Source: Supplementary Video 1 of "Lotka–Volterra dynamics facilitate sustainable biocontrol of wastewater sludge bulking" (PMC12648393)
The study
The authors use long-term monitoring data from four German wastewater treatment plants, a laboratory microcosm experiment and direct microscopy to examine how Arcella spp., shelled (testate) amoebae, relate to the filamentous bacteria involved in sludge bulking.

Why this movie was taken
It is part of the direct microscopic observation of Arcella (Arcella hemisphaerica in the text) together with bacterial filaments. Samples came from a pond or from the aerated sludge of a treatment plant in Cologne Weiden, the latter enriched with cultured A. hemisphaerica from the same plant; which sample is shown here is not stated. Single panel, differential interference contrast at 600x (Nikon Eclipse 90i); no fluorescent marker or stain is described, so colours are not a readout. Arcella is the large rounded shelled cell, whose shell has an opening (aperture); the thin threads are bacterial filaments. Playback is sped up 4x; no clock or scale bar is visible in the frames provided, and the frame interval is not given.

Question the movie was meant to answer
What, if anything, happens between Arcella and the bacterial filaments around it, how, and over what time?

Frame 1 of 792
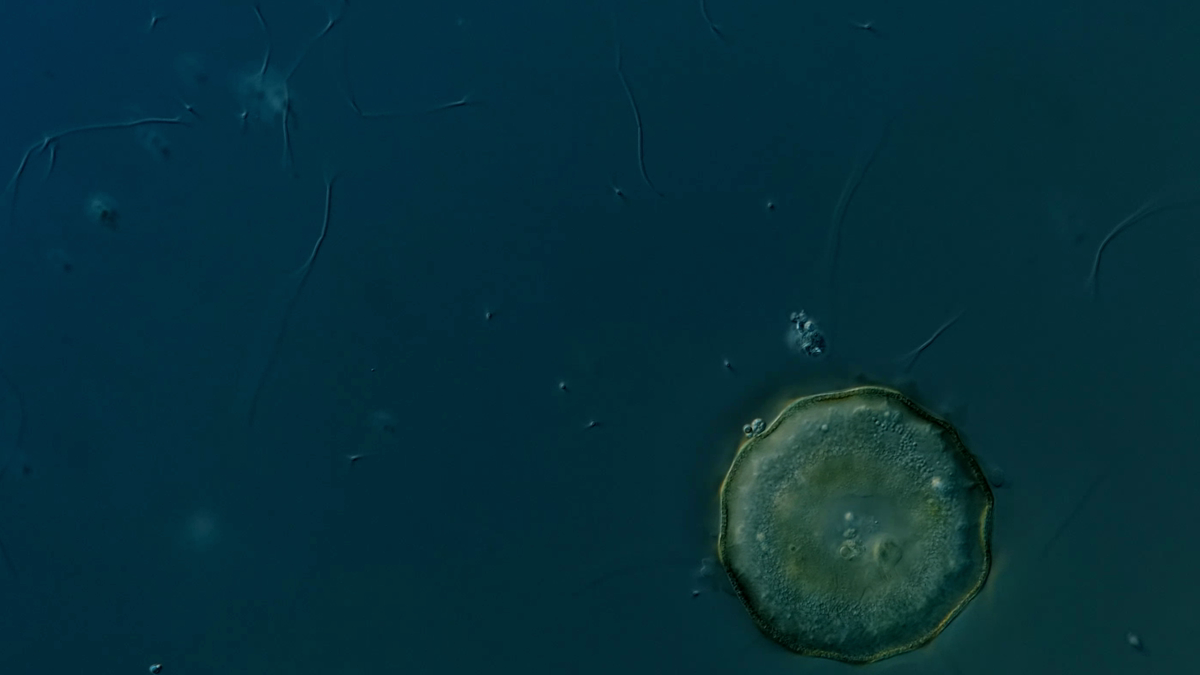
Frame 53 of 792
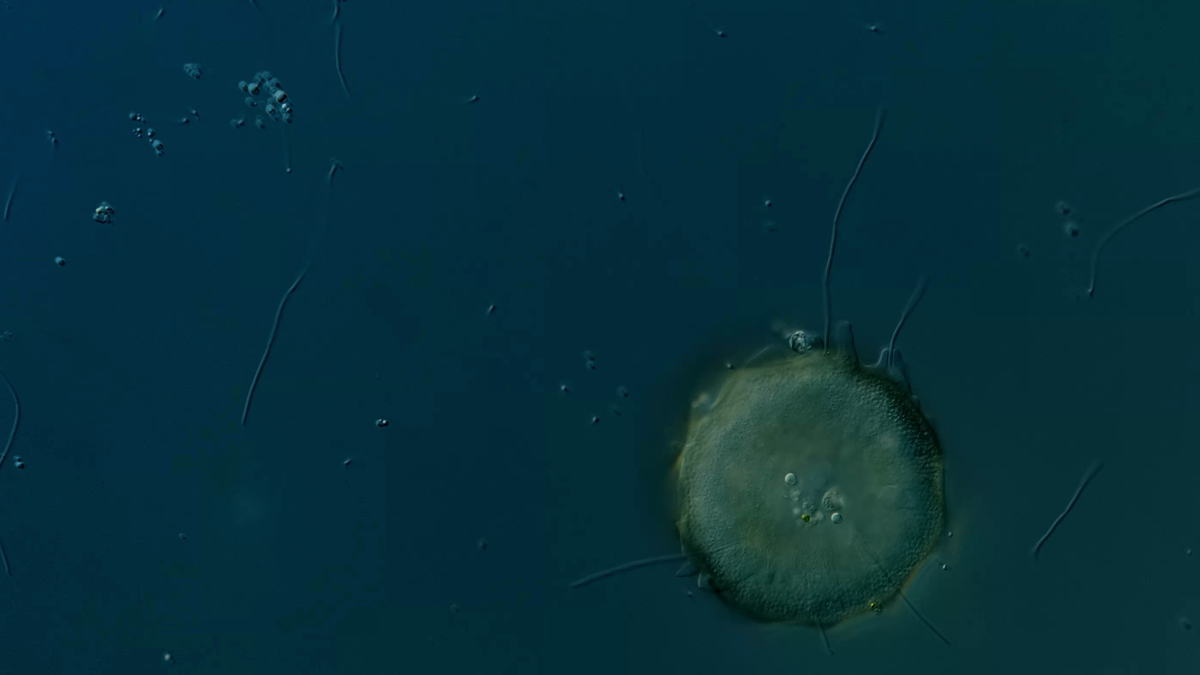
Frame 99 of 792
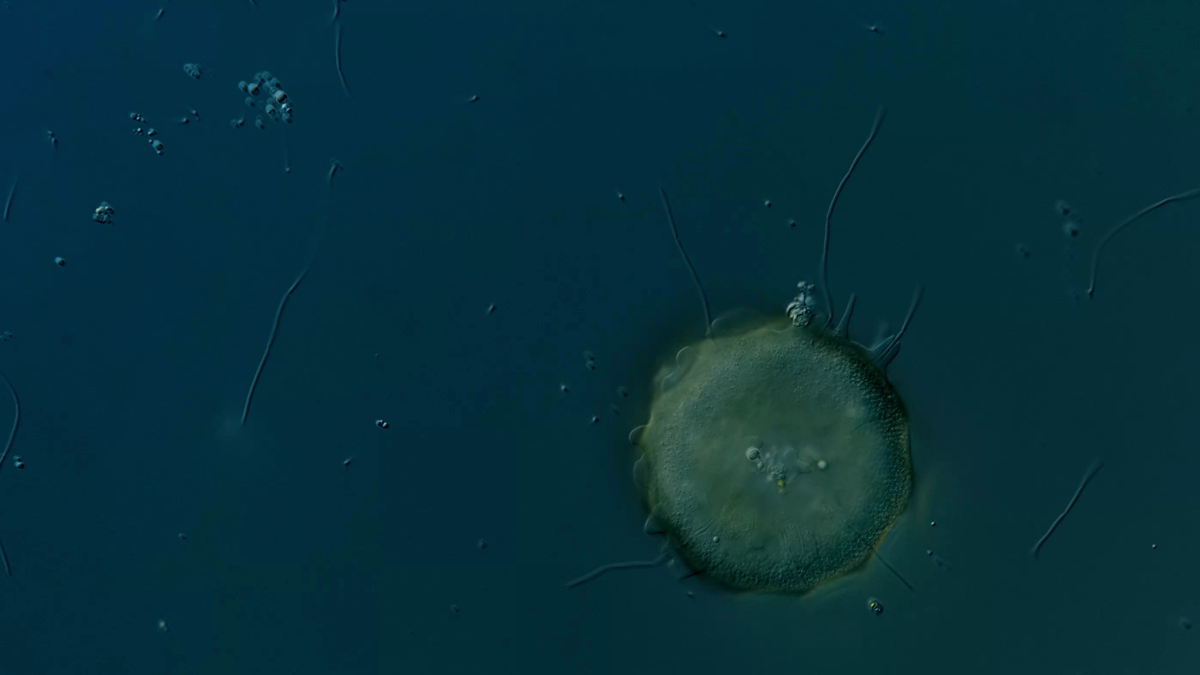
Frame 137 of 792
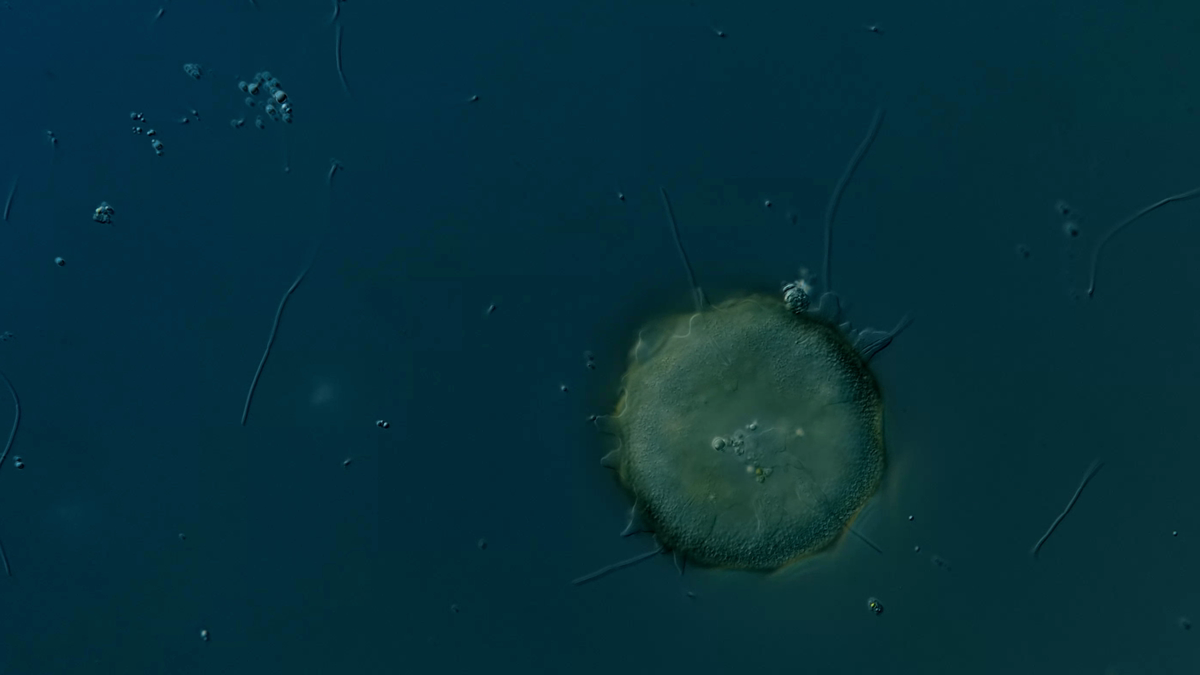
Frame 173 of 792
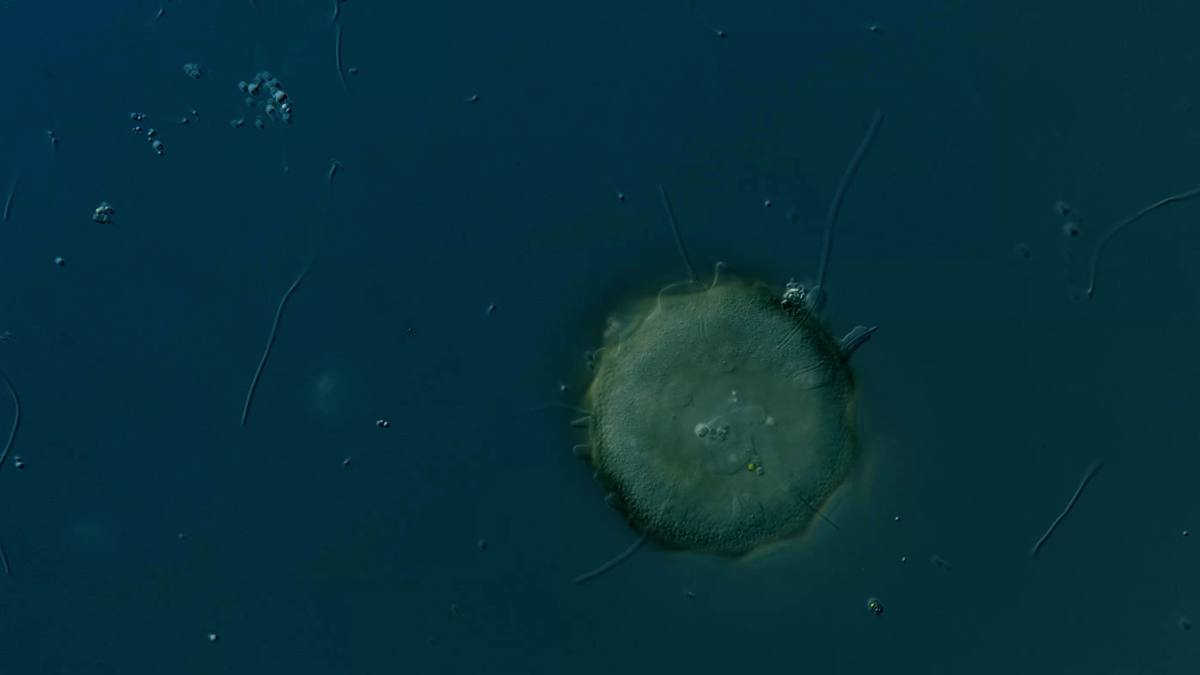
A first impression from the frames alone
Isolated dots on the substrate appear to be the attached feet of upright filaments: a largely hidden standing population. Seen: at least two small dots lie ahead of the cell from frame 1 and keep their places. The shell covers them, and later a thread is visible whose outer tip stays at that same place (about 497-551 for one, 655-700 for the other). When each thread vanishes, the dot is again all that remains (from 565 and from 723). In frame 1, at a higher focus, a lying or leaning filament also ends at another dot, and by frame 23 only the dot is sharp. Inference: many 'particles' are end-on or basal views of filaments fixed at one end, which the amoeba bends down into focus. My notes linked the vanished threads to attached tips, but missed that the dots existed before the cell arrived. This would explain why filaments appear at the rim so suddenly and why many far ends never move, and it means filament number is underestimated in one focal plane.

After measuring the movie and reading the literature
Tiny dots are feet of upright bacterial filaments
In this one movie, most of the fixed specks tested around a feeding shelled amoeba are threads seen nearly end-on and held at one point; the amoeba bends them flat, and some leave a dot behind again while others vanish.

What could not be tested comes first. There is no second movie, no calibrated z-stack, side view or stain, so the height, identity and glue of the filaments stay unknown. The evidence is one amoeba in one field, with hand-picked dots.

The first reader proposed that specks around the amoeba are the feet of standing filaments. For the specks I could test, this holds. The movie opens with a focus sweep. Granules on the surface are sharp at frames 19-21 and gone at 9-11, when the shell interior is sharp. With the same tracker, 14 of 16 specks keep at least 30% of their contrast and slide in their own directions, as a tilted rod does when the focal plane climbs it; 9 of 10 granules fall to 7% or less. Two specks fail like granules, though each continues as a lying thread in frame 1. One granule appears to pass because the tracker moved onto a neighbour.

The shell crosses and uncovers five such specks. All five carry a thread with an end at the speck, two on entry by eye and three on exit by measurement. In two of them the thread is then lost within one decoded step (561-563, 721-723) and a dot remains. The measured ends lie 2-8 px from the dots and, for the first, stay there for 60 frames. A sixth speck, never covered, becomes the foot of a long thread.

Some details go against the neat version. The returned dots are not exact copies: one sits about 5 px away, the other is more elongated and weaker. Not all specks are feet. About 15 dots against about 13 lengthwise filaments, by my visual count, means one plane misses around half, not most.

The fate of the five is mixed: two leave a dot, three leave nothing, one of these apparently uprooted. Slipping free with recoil and cropping near the base both fit the two survivors, and my shape test did not separate them. Any effect on feeding rate is therefore a suggestion.

The source paper reports gripping, pulling and bending of filament ends; in the passages, Figure 4 and supplement I read, it does not mention standing filaments, feet or releases. Attached filaments are well known in wastewater bacteria. The result is a sound new case of a known kind, useful to anyone counting prey from one focal plane.

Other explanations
1. Loose particles that tips happen to touch: under 3% for the tested dots. Against: chance of one tip within 7 px of any of 15 dots is 0.3%; focus test. For: some specks really are granules, e.g. (622,390), so the claim does not cover all specks.

2. Drift, DIC shear or parallax explains the travel: under 2%. Against: directions differ between dots in the same frames.

3. Threads A and B were cropped near the foot rather than slipping free and springing back: about 45%. For: loss within one decoded step; A and B come back with weaker core and slightly less blur around them (A 1.08 to 0.96, B 1.19 to 0.80, controls within 0.1) and a changed place or shape. Against: a thread standing back at a new angle gives the same changes; A's short tail just after release shrinks over later frames, as a slowly righting thread might. No late focus sweep exists.

4. Held by mid-length or by debris instead of an end: about 10%. Against: no continuation beyond the dot was seen. For: two entry cases lie partly under the textured shell.

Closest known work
Nearest opened paper: PMC12648393 (source), same movie, with gripping, pulling and bending of filaments. Left as new: the dots as sections of standing filaments, the pinned feet, and the two outcomes after crossing.

PMC11355018 (opened, passages): Thiothrix-morphotype filaments in wastewater attach and often form rosettes; so end-attachment is known, but no amoeba, and identity here is unknown.

PMC9455678 (opened, passages): Thiothrix attached at hair bases on amphipods; different setting.

PMC5660804 (opened, passages): cable bacteria attached to carbon fibres by single terminal cells; no predator.

PMC9326267 and PMC5418312 (openings only): filament bending stiffness; rotifers eating sludge filaments.

Ten searches gave no paper on amoebae bending and releasing anchored filaments; older and non-open literature was not searchable.

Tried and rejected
Two drift patches failed in phase correlation and were dropped. The automatic detector returned 223 peaks, mostly shell texture and compression blocks, so dots were hand-picked; this selection is a weakness. The first contrast comparison left out five dots that turn into lying threads and used tracked places for dots but fixed places for granules; it was replaced by one tracker for both classes, which weakened the result from 11 of 11 to 14 of 16. A before/after shape comparison meant to separate recoil from cropping did not decide it and found that returned dots differ from the originals. Later brightness changes near 331-343 and 745-757 gave no useful focus sweep. No scale or z-step, so no heights or angles.

